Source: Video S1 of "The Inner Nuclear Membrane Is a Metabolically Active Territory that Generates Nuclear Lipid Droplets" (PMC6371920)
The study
The authors use genetically encoded fluorescent lipid sensors in living budding yeast (S. cerevisiae) to examine lipids at the inner nuclear membrane, and test how changes in lipid metabolism affect them.

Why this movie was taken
It follows cells over time as the enzyme Cds1, which converts phosphatidic acid (PA) to CDP-DAG, is inactivated. The cells are cds1-ts, a temperature-sensitive mutant, grown at 23°C and then moved to 37°C, the restrictive temperature. They express a PA sensor (Opi1 Q2 domain) fused to mCherry and carrying a nuclear localization sequence (presumably shown in red). BODIPY 493/503 stains the neutral lipids of lipid droplets (presumably green). Single merged view, live fluorescence microscopy. Imaging began after 40 min at 37°C, with one image every 20 min; the caption says for 4 hours. Some of the file's frames may be repeats. No clock is visible in the frames supplied. Scale bar 2 µm.

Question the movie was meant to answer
Do the distribution of the nuclear PA sensor and the BODIPY-stained structures change during Cds1 inactivation, and if so when and where relative to each other?

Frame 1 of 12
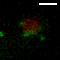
The nucleus of this budding yeast cell is still handling its phosphatidic acid (PA) without visible build-up: the Q2-mCherry sensor, carried in by its localization sequence, fills a nucleoplasm just under 2 µm across in a dim, grainy haze, with no clear rim or bright patch. A sensor that binds PA should leave this soluble pool and dock on the inner nuclear membrane once PA there becomes abundant, so the haze suggests that little is exposed on that face.

PA is a branch point. Cds1 converts it to CDP-DAG, the precursor of most phospholipids, while the phosphatase Pah1 converts it to diacylglycerol, which can be acylated to triacylglycerol and stored in lipid droplets. In yeast, droplets form from the ER, which is continuous with the nuclear envelope. Inactivating Cds1 at 37°C should dam the first route, raising PA and probably pushing lipid toward storage; the test is whether the inner nuclear membrane takes part.

About 40 minutes into the shift, BODIPY marks only a few small neutral-lipid deposits. Two lie against the nuclear edge, one drawn out along it, and another sits slightly away in the cytoplasm. Where BODIPY overlaps the nuclear margin, a droplet above or below the nucleus could explain it, so this does not show storage inside.

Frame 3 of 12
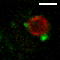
PA now appears to be building up on the inner nuclear membrane: the Q2 sensor, still an even haze 20 minutes ago, has gained a brighter, uneven rim around most of the nucleus. With Cds1 failing, PA is probably consumed more slowly than it is made, and because the sensor is confined to the nucleus, docking there reports PA on the nucleoplasmic face. The interior is dimmer than the rim but about as bright as at the start, while total nuclear signal has nearly tripled. The rim is therefore added to the soluble pool, not visibly drained from it; more sensor, better retention in the nucleus or brighter display could all contribute, but none readily explains the edge itself. Patches in the rim may be PA-rich areas or sensor sampled unevenly.

The nucleus also looks wider, from about 1.8 to 2.1 and now 2.4 µm. The widening began before the rim showed; growth or a more equatorial focal plane would both do this.

Neutral lipid has changed less clearly. One strong BODIPY deposit and a smaller one touch the nucleus from outside, while the drawn-out deposit is gone from view. PA enrichment thus precedes any convincing storage inside the nucleus; the BODIPY flecks over it barely exceed background.

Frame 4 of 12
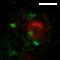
The PA sensor is now concentrated along one side of the nucleus, in a crescent about 1.4 µm long, while the rest of the rim has faded into a weak haze. PA may be collecting in one region of the inner nuclear membrane, perhaps where its local supply exceeds its use as Cds1 fails. A tilted or shifted nucleus, with only part of its envelope in focus, could give the same pattern, and total nuclear signal has also dropped by about a third, so this does not yet show a stable PA domain. The nucleus as a whole, haze included, remains about 2.2 µm across against 1.8 µm at the start, so its earlier widening has largely held and growth remains possible.

Neutral lipid now overlaps the nucleus: a weak BODIPY deposit lies just inside its margin, away from the PA crescent, while stronger deposits remain in the cytoplasm. This is the first candidate for storage inside the nucleus, but a droplet above or below it remains possible. If the deposit is nuclear, its separation from the crescent suggests that PA enrichment and storage need not coincide.

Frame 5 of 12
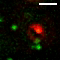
PA-binding sensor is now concentrating into a compact body reaching inward from the nuclear edge: the crescent has become a much brighter patch about 1 µm across, on the same side of the nucleus, while a faint rim remains and much of the interior is dark. The persistence of that side favours a real PA-rich site over a passing tilt, and the dark interior fits recruitment of soluble sensor onto membrane.

For the first time BODIPY seems to coincide with the sensor, at the patch's brightest, inner part. PA backed up behind failing Cds1 could be passing through diacylglycerol into triacylglycerol here, forming a droplet whose surface binds the sensor. Folded inner membrane, a droplet above or below, or mCherry bleed-through could look similar.

The earlier candidate inside the opposite margin is gone, and a weak deposit now straddles the nuclear edge beside cytoplasmic droplets, so my suggestion that PA and nuclear storage are separate now looks weaker.

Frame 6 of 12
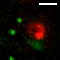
The PA sensor remains concentrated at one or more sites on the same side of the nucleus, which strengthens the case for lasting local enrichment. Its brightest focus is now a compact body about 0.8 µm across, sitting roughly 0.6 µm from the previous peak and against the edge that faces the perinuclear droplets. A band along the margin links it to a weaker patch near the old site. The PA-rich structure may have slid along the inner nuclear membrane, or a second site may have come into focus as the nucleus turned; 20-minute sampling cannot separate these. The rest of the nucleus holds a weak haze instead of a dark interior, as expected from a section nearer the envelope.

BODIPY no longer clearly matches the sensor focus. Because the sensor is still intense there, simple mCherry bleed-through explains the earlier overlap less well, but a settled nuclear droplet is also unproven. Just outside, neutral lipid forms a broad, dim cluster, probably defocused cytoplasmic droplets.

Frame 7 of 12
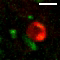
PA enrichment now looks like one continuous domain covering roughly half of the inner nuclear membrane. The Q2 sensor forms a thick crescent joining the compact body, still about where it was 20 minutes ago, to a much brighter arc around 1.2 µm away. Seeing both regions together favours coexisting sites over a single structure sliding between them. The opposite half has no distinct rim, only soluble-looking haze, so with Cds1 failing, PA, or the packing defects that help such sensors bind, may be locally concentrated.

Weak BODIPY signal again tints the sensor, in the compact body and along part of the arc. This modestly revives the case for neutral lipid forming at PA-rich membrane, but it is far dimmer than in cytoplasmic droplets, and bleed-through from the now brighter mCherry could contribute. The strong neutral lipid stays outside: the dim perinuclear cluster now appears as a band about 2 µm long beside the sensor-poor envelope, possibly several unresolved droplets.

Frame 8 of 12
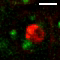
The inner nuclear membrane still appears rich in PA, but the enriched region has changed place. The Q2 sensor's brightest body, about 0.8 µm across, now lies on the opposite side of the nucleus, about 1.3 µm from its previous peak, joined to an arc with a smaller spot farther along the edge. The former site has only a weak, patchy rim. Nearby cytoplasmic droplets stayed roughly in place, so the whole cell did not simply turn. The nucleus may have rotated within it, carrying the domain along, or PA sites may have dissolved and re-formed; 20-minute sampling cannot distinguish these. The persistence on one side that I stressed earlier therefore does not mark a site fixed relative to the cytoplasm.

BODIPY again only faintly tints the sensor body, so bleed-through remains possible and nuclear storage unproven. The perinuclear droplet band has become a compact cluster about 1 µm wide outside the envelope, near the smaller sensor spot but without clear overlap.

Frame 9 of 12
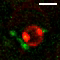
The nucleus is gathering its PA sensor into two separate bodies on the inner nuclear membrane, about 1.6 µm apart, while a thin, weaker rim traces most of the envelope. The interior away from them is a little dimmer than the haze seen at the start, even though total nuclear signal is about four times higher. Sensor is therefore mostly on membrane, though a soluble pool remains, and coexisting sites fit better than one travelling domain. The larger body, about 1.1 µm long and bulging inward, lies near the smaller spot of 20 minutes ago, which may have grown or merged with the former peak.

BODIPY now forms a distinct peak inside this body but not in the similarly bright second one. Simple bleed-through should tint both, so my earlier caution on that point weakens. Backed-up PA may be feeding neutral lipid into a droplet whose surface binds the sensor, although a droplet above or below remains possible.

Outside, a thin BODIPY-stained strand runs from the perinuclear deposit toward another cytoplasmic droplet, perhaps unresolved droplets along ER, and a small deposit touches the envelope beside the second body.

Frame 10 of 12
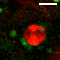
PA-rich regions remain at two sites on the inner nuclear membrane, but both lie about 70-75° farther round the nucleus in the same direction and are about 1.4 µm apart. That matching shift, while the neighbouring cytoplasmic droplets hold nearly the same places, favours nuclear rotation carrying the domains along, although dissolving and re-forming within 20 minutes is still possible. The larger sensor body has broadened to roughly 1.6 µm and reaches toward the nuclear centre, where haze has returned about threefold brighter, and total nuclear signal is up by about half. PA-rich membrane may have spread, or the section may catch more envelope face-on, although the nucleus is no narrower, at about 2.4 µm or slightly more. More sensor or brighter display could also contribute.

The distinct BODIPY peak has not persisted: only a diffuse tint lies within the larger body, so my stronger case against bleed-through there weakens again. A separate BODIPY overlap appears at the nuclear margin beside the smaller body, where sensor is weaker. Bleed-through explains this poorly, but it may be the droplet previously touching the envelope nearby, now overlapping its edge, so storage inside remains unproven.

Faint sensor-channel signal follows the cell edge, a little brighter than 20 minutes ago.

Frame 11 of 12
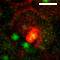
Neutral lipid now coincides most clearly with PA-rich membrane in the nucleus. The two sensor bodies have given way to one elongated body about 1.7 µm long and 1 µm wide, holding two BODIPY peaks about 0.5 µm apart, the stronger as bright as the cytoplasmic droplets. BODIPY varies several-fold across parts of the body where the sensor is equally bright, so bleed-through, which I had let back in, is now a poor explanation, although the sensor is at the display's maximum there. Backed-up PA is probably reaching triacylglycerol in droplets whose surfaces, or surrounding inner membrane, bind Q2. Later work from the same group describes this sensor enriching first at the inner nuclear membrane and then on nuclear droplets, which stay bridged to it (PMC8480995). One plane cannot exclude droplets above or below.

The PA sites may have merged, or one may have left focus. The round nuclear outline is lost: only weak sensor haze and a strand remain around the body, so the envelope may be distorted, out of focus or leaky.

The sensor-channel line along the cell edge has doubled in brightness, and signal fills the cytoplasm beside the nucleus. Sensor outside the nucleus may be binding plasma-membrane PA, but weak BODIPY-channel signal rises in part of the cytoplasm too and neighbouring cells also brighten, so autofluorescence or display scaling could explain much of it. The neighbouring cytoplasmic droplets stay roughly in place.

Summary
In this cell, PA that Cds1 normally converts to CDP-DAG probably backs up at the inner nuclear membrane, and some seems to be diverted through diacylglycerol into stored neutral lipid. The file holds 11 different images, the twelfth repeating the last; at 20-minute steps from 40 min they end at 240 min, which fits the stated 4 hours if that is counted from the shift to 37°C.

At 40 and 60 min at 37°C (frames 1 and 2), the Q2 sensor was a dim nucleoplasmic haze, with a few BODIPY-stained deposits outside or at the nuclear edge. By 80 min it formed an uneven rim on top of that haze, and at 100 min a crescent. From 120 to 160 min it concentrated into a compact body and then a thick domain over about half the envelope. At 200 min two bodies stood on a thin rim, with the interior slightly dimmer than the starting haze. Total nuclear sensor signal rose about sixfold by 220 min, so the change is not only a transfer of a fixed soluble pool to membrane; more sensor, better retention or display scaling may contribute. The nucleus widened from about 1.8 to 2.4 µm by 80 min and then stayed near 2.2-2.5 µm. BODIPY overlap with sensor-rich sites came and went from 120 min, becoming strong only at 240 min, as two peaks inside one large sensor body. Cytoplasmic droplets persisted throughout.

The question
Partly answered. The sensor's distribution clearly changes from haze to rim, crescent and discrete bodies (frames 1, 3, 4, 7 and 9). BODIPY changes later and less steadily: overlap is ambiguous in frames 5 and 7, appears as a peak in only one of two similarly bright bodies in frame 9, and is clearest in frame 11. PA enrichment therefore precedes convincing colocalized neutral lipid, which supports storage at PA-rich inner nuclear membrane. The same order, membrane first and nuclear droplets next, is described for this sensor in later work, which also recalls that Cds1 mutations induce both nuclear and cytoplasmic droplets (PMC8480995). The cell in the paper's companion movie also passes from haze to sensor-rich bodies with BODIPY peaks. One optical plane cannot exclude droplets above or below the nucleus, or outer-membrane droplets indenting it. Without a wild-type cell at 37°C, the movie alone cannot attribute the change to Cds1 loss.

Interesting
Sensor-rich sites change position between frames 7 and 9, and between frames 9 and 10 both bodies shift by about 70-75° in the same direction, while cytoplasmic droplets stay roughly in place. The nucleus may rotate with its PA domains, or the domains may re-form. I am fairly sure of the displacement, unsure of its cause. Imaging every minute in three dimensions with a labelled spindle pole body would separate these.

The final sensor body is about 1.7 by 1 µm, larger than its BODIPY peaks. It could be clustered droplets or folded inner membrane around them. No sensor ring around each peak is visible, but the sensor is at the display's maximum over much of the body and resolution is limited, so a ring could be hidden. Unclipped images and correlative light and electron microscopy would show which.

Weak sensor-channel signal traces the cell edge faintly in frames 9 and 10 and clearly in frame 11, when the round nuclear outline is also lost and the cytoplasm brightens. Sensor may be leaking or retained outside the nucleus and binding plasma-membrane PA; confidence is low, since BODIPY-channel signal in part of the cytoplasm and the neighbouring cells brighten too, so autofluorescence or display scaling could contribute. Unscaled imaging of a PA-binding-dead sensor, a sensor-free strain and a separate nuclear import reporter would test this.

